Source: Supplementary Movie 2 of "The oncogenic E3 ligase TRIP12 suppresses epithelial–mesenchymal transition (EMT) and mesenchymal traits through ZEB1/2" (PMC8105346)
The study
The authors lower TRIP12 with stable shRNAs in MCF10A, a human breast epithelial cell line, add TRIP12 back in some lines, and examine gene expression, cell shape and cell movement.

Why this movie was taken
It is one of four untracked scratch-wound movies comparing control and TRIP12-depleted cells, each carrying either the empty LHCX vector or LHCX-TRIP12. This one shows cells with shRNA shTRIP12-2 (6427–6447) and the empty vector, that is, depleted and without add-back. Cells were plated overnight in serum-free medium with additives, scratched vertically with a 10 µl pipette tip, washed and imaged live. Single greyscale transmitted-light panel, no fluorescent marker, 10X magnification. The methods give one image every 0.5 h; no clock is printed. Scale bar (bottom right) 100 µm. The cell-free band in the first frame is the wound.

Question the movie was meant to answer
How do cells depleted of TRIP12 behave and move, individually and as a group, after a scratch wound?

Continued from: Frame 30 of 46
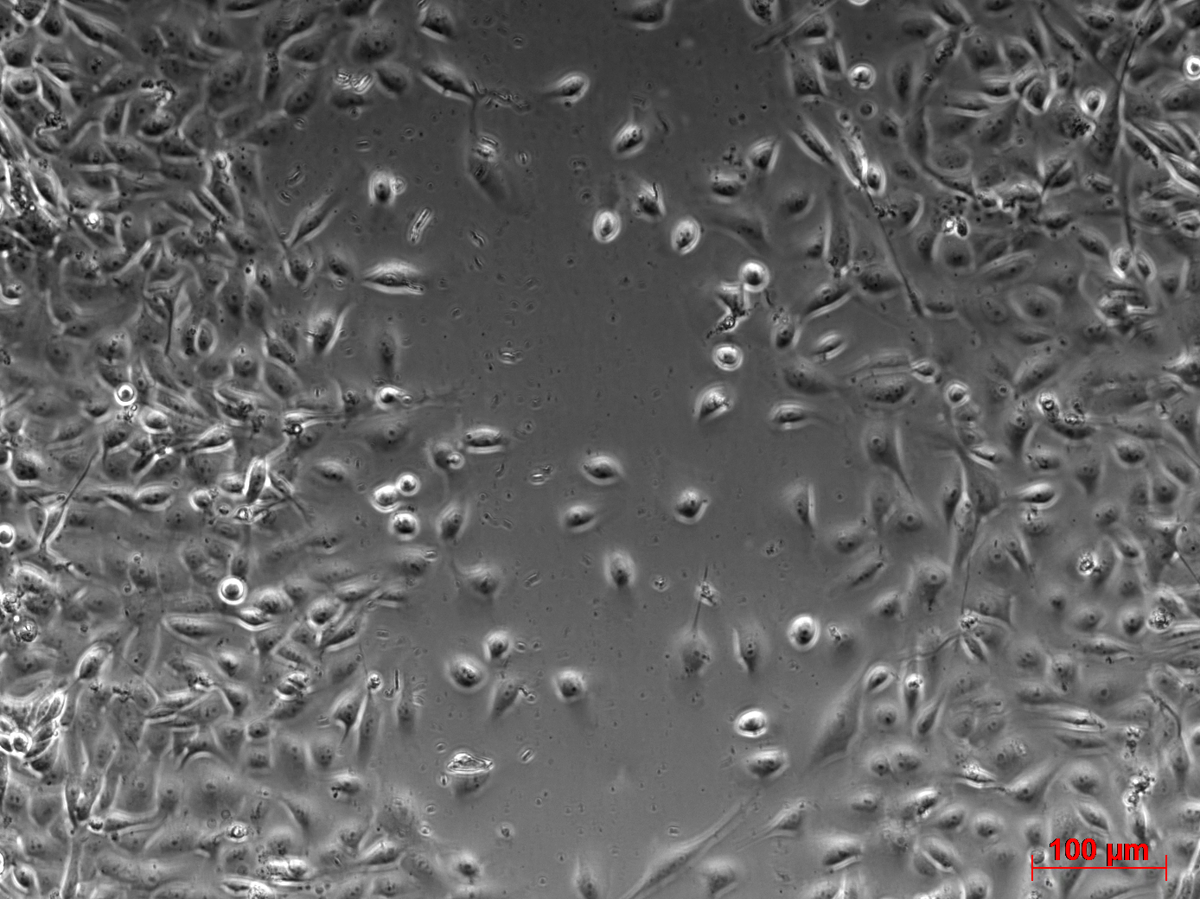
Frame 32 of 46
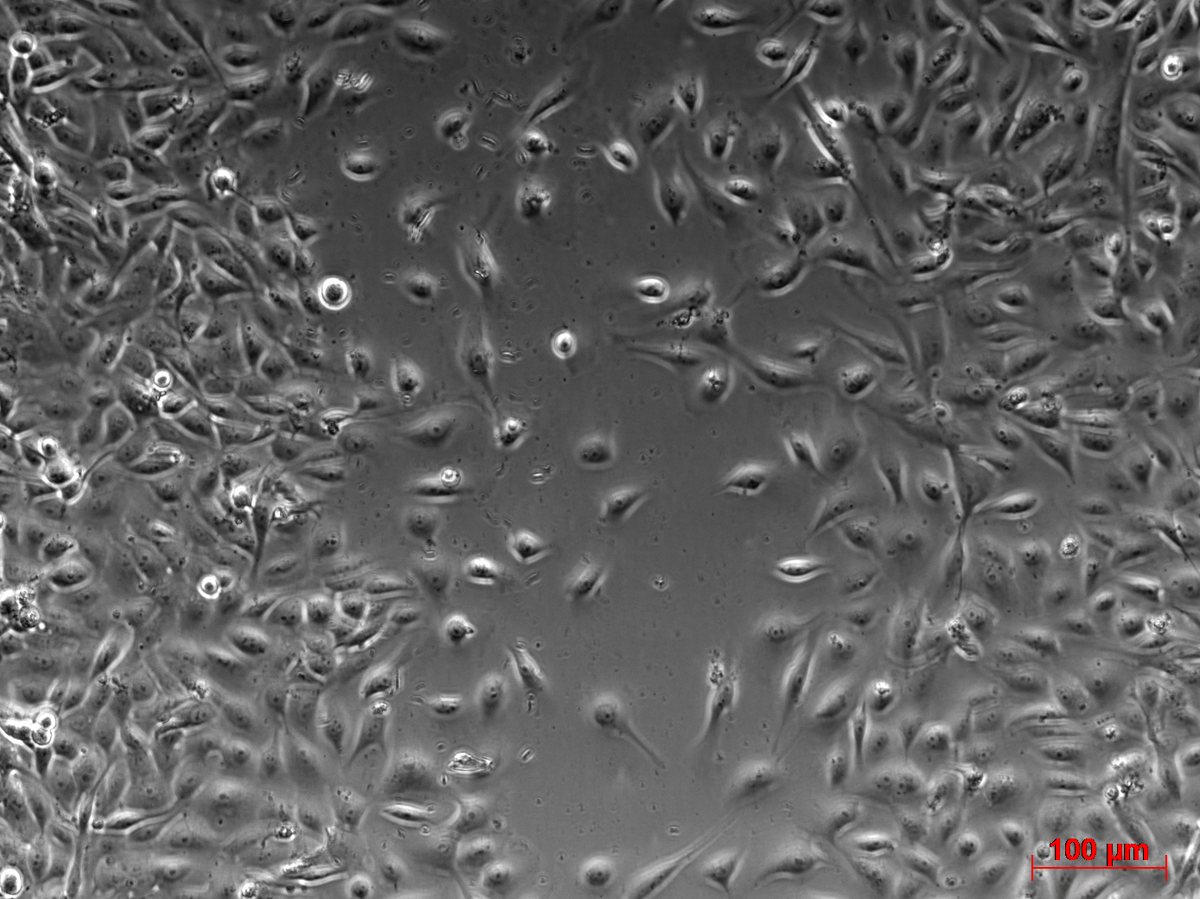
The depleted cells keep scattering into the gap, with brief strings but no sheet. Within half an hour, a compact cell beyond one margin appears to become a spindle pointing toward mid-wound, with elongated cells lined up behind it, so short-range following is possible. Opposite, cells in the wound form a thin chain running along the gap. Another linked pair lower down probably separates by the end, so junctions that form seem not to last.

The debris I read as a rear anchor has travelled about 55 µm and now sits on its cell. That strand must have lost its substrate hold and was probably reeled in by actomyosin contraction.

The three spheres at the margin give way to at least two spreading cells, with a small sphere perched on one, so most were viable. The sphere in the flank becomes two-lobed but then shows unequal parts, leaving mitosis or blebbing open. A new smooth sphere at the margin may be entering mitosis.

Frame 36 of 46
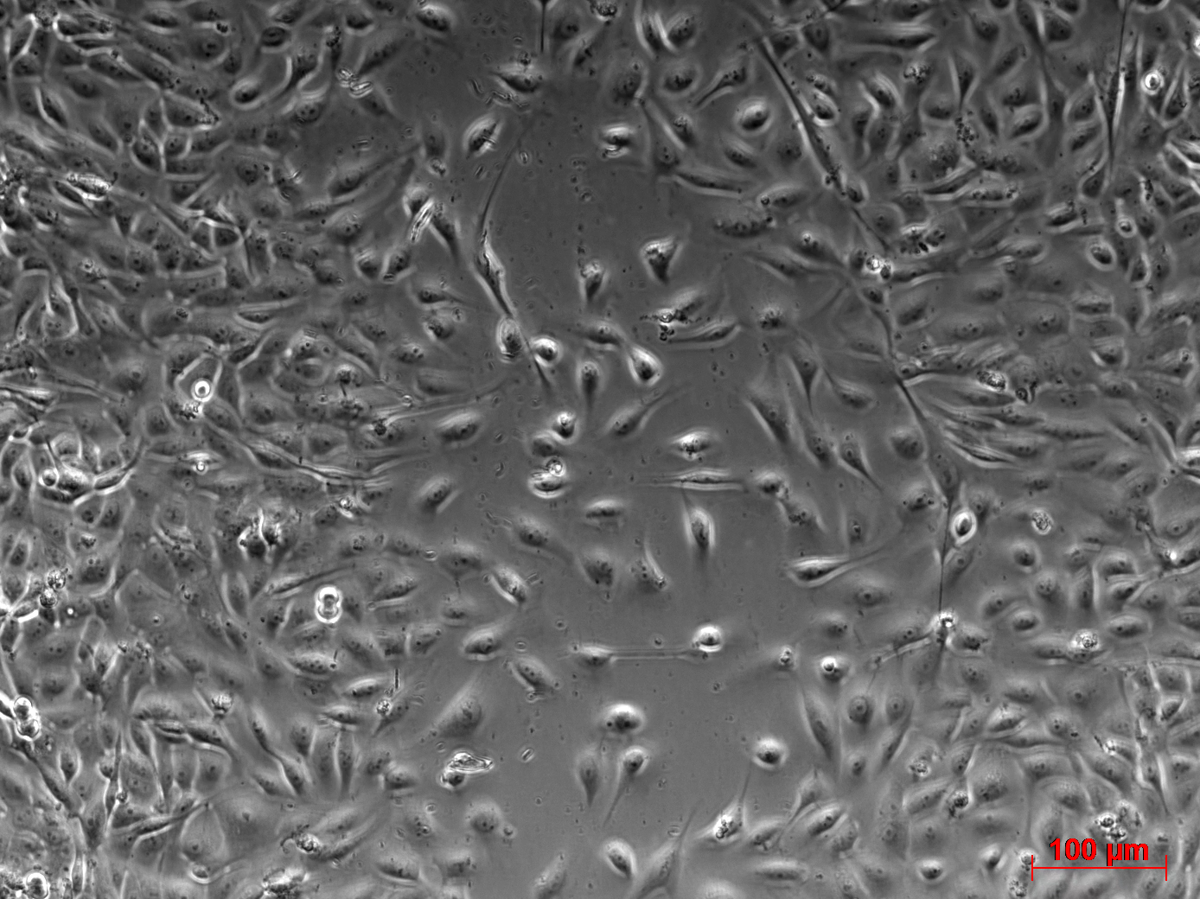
The depleted cells now bring the two margins into near contact at mid-height, by packing the gap with individuals rather than joining fronts. Cells from both sides lie tens of micrometres apart there, but bare substrate still separates them, and wider gaps persist above and below. The denser population of one flank has also moved forward, so filling no longer rests on scouts alone.

The cell carrying the small sphere crawls about 20 µm in each half hour toward mid-wound, showing steady solo polarity; the sphere is probably a passive rider. By contrast, a neighbour stretches to about 200 µm and its body stalls while others pass or gather at its tip, as if firmly anchored at both ends.

Lower down, two adjacent elongated cells probably separate, leaving a thin strand about 80 µm long, consistent with a weak contact pulled apart.

The smooth sphere at the margin became a pair half an hour later, then spreading cells, supporting mitosis; another two-lobed sphere appears by the end.

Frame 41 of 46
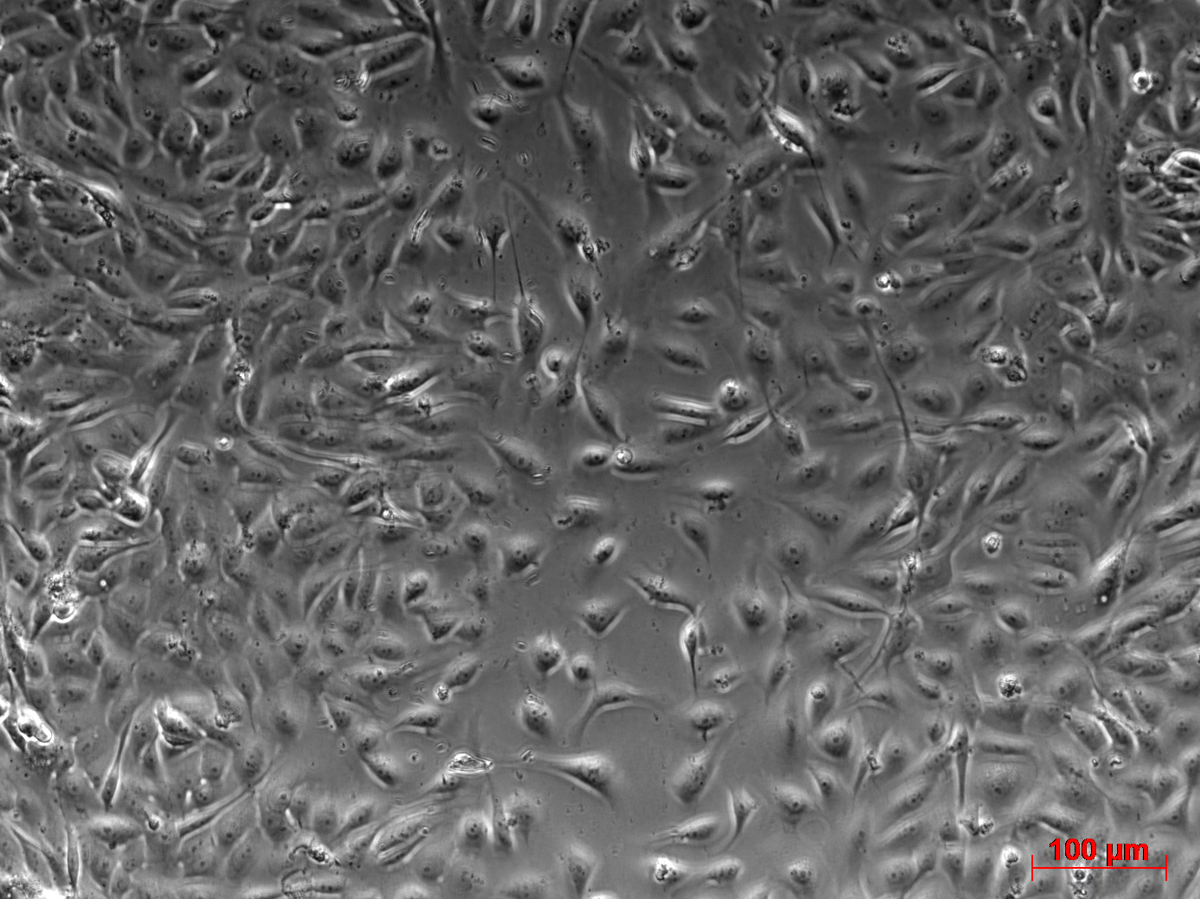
The depleted cells now join the two margins at mid-height, as a loose bridge of individuals touching at tips and sides rather than two fronts merging. Above it the bare patch has narrowed as spindle cells enter from both sides; below, cells are more numerous but still separated by substrate.

Crowding may be slowing the crawlers. The cell carrying the sphere, which covered about 20 µm per half hour, now averages roughly 10 µm and ends between two neighbours. Contact inhibition of locomotion would explain this, though simple obstruction is also possible.

Lower down, a cell crawls away from fixed debris at about 20 µm per half hour, drawing out a tail that reaches roughly 75–80 µm. Its rear stays anchored while the body advances, so rear release lags protrusion. The thin strand left by the separating pair breaks within half an hour, confirming that contact was weak.

The flank's two-lobed sphere vanishes within half an hour, consistent with completed division, though its daughters cannot be picked out.

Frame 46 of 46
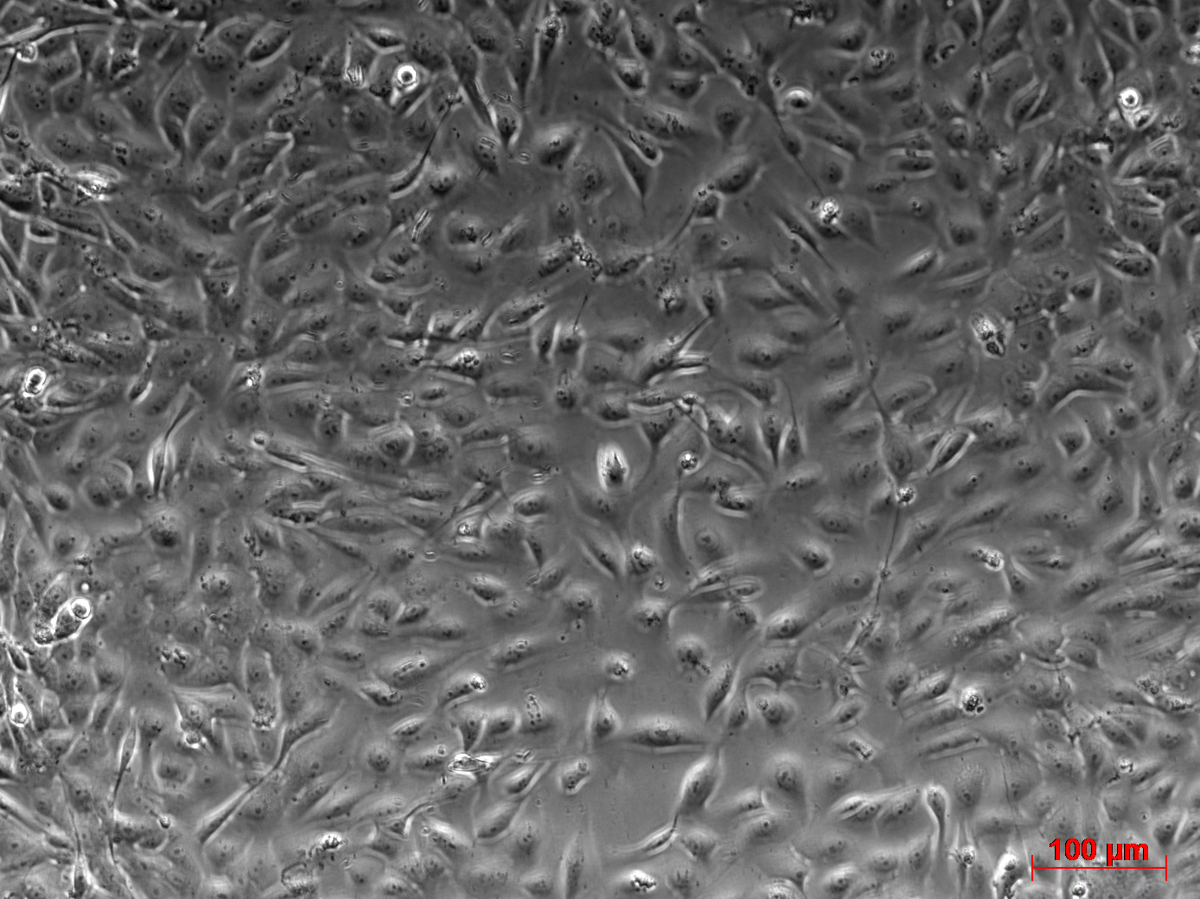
The depleted cells finish by packing the wound almost closed without knitting into a cobblestone sheet. Upper and middle regions now hold near-flank densities, but cells there point in mixed directions, with slivers of bare substrate between them and larger patches lower down. Crowding, more than cohesion, seems to set this end state, and the divisions seen earlier probably helped.

Contacts still turn over: a cell briefly touches the debris-tethered cell with a thin tail, then lets go. The tethered cell slows to about 12 µm per half hour, then loses its tail and becomes a free spindle, so rear adhesion held it back before finally yielding. The small sphere keeps moving about 10 µm per half hour, no slower than before although the gap is now denser, and it ends at the tip of a long spindle. It may have changed carriers, so it is a weaker readout of crowding than I suggested. A refractile, rounded cell still shifts 20–35 µm per half hour.

Closure here is by scattering; linking that to TRIP12 loss requires the control and add-back movies.

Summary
These MCF10A cells, depleted of TRIP12, closed most of a roughly 600 µm wound in 22.5 h by dispersing individually. During the first 2 h, injured edge cells respread, and some had narrow processes instead of a continuous lamellipodial front. By 3.5–5.5 h, single spindles were breaking away without followers. At about 9.5–10.5 h, solo runners covered roughly 90–140 µm per hour, probably using stable internal front–rear polarity, while the margins lagged. Cells advanced by protruding, anchoring and retracting the rear; where rear adhesions held, bodies stretched into long tails, and one solo cell instead repeatedly followed a long thin process held ahead of it. Contacts usually broke within an hour or so, consistent with weak junctions. From 5.5 h, spheres giving way to paired cells showed that divisions also added cells. By 14.5 h the flanks had moved in behind the scouts, and by 20 h a loose bridge joined the margins. At 22.5 h the wound was nearly filled with cells in mixed orientations, with bare patches remaining, mainly lower down; bare substrate had fallen from roughly 60% to 15% of the field.

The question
The depleted cells behave mostly as motile individuals. They elongate, leave the edge alone, sometimes turn along or back toward it, and exchange neighbours readily (frames 8–20). Group behaviour is limited to short-lived strings and one side-by-side row, which advanced about 40 µm before scattering (frames 24–26). The gap closes by scattering, later crowding and some division (frames 30–46), not by a cohesive sheet.

The companion movies support a role for TRIP12. In the control, both margins advance as nearly continuous fronts. They cover a wider gap (about 700 µm) by about 14 h and end as a cobblestone sheet. The depleted cells need about 21 h for similar coverage, so they are fast alone but slow as a group. Regions about 90 µm apart move in nearly unrelated directions in the depleted cells (mean direction cosine about 0–0.2), against about 0.4–0.65 in the control from 6.5 h on. Adding TRIP12 back gives intermediate order (about 0.25–0.45) and faster closure, with spindly cells and some gaps remaining, so rescue looks partial. This is one field per condition with different starting widths and densities, and half-hour sampling makes some identities uncertain.

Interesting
First, some rounded cells respread alone (frames 3–6, 16–18). They may tolerate loss of attachment, perhaps resisting anoikis. Respreading is well supported; resistance is a guess. Suspension culture with caspase reporters, comparing all four lines, would test it.

Second, rear release often limits movement: the lone leader stayed stretched for hours (frames 12–24), and a tethered cell slowed until its tail let go (frames 38–44). Slow adhesion turnover or weak rear contractility could explain this. I am fairly confident of the delay, not its cause. Paxillin and myosin imaging, with calpain or ROCK inhibition, would separate them.

Third, losing E-cadherin alone may not explain the scattering. In other work, MCF10A without E-cadherin close scratches more slowly (about 27 h against 15 h) but keep cell–cell contact and do not undergo EMT (PMC4131020). The depleted cells probably change a broader programme, and their filling resembles spreading down a density gradient: cells turn back, pass one another and keep dividing. Random motility plus proliferation might suffice. I am moderately sure. Junction and EMT-factor staining, plus nuclear tracking with and without mitotic block, would test both ideas.

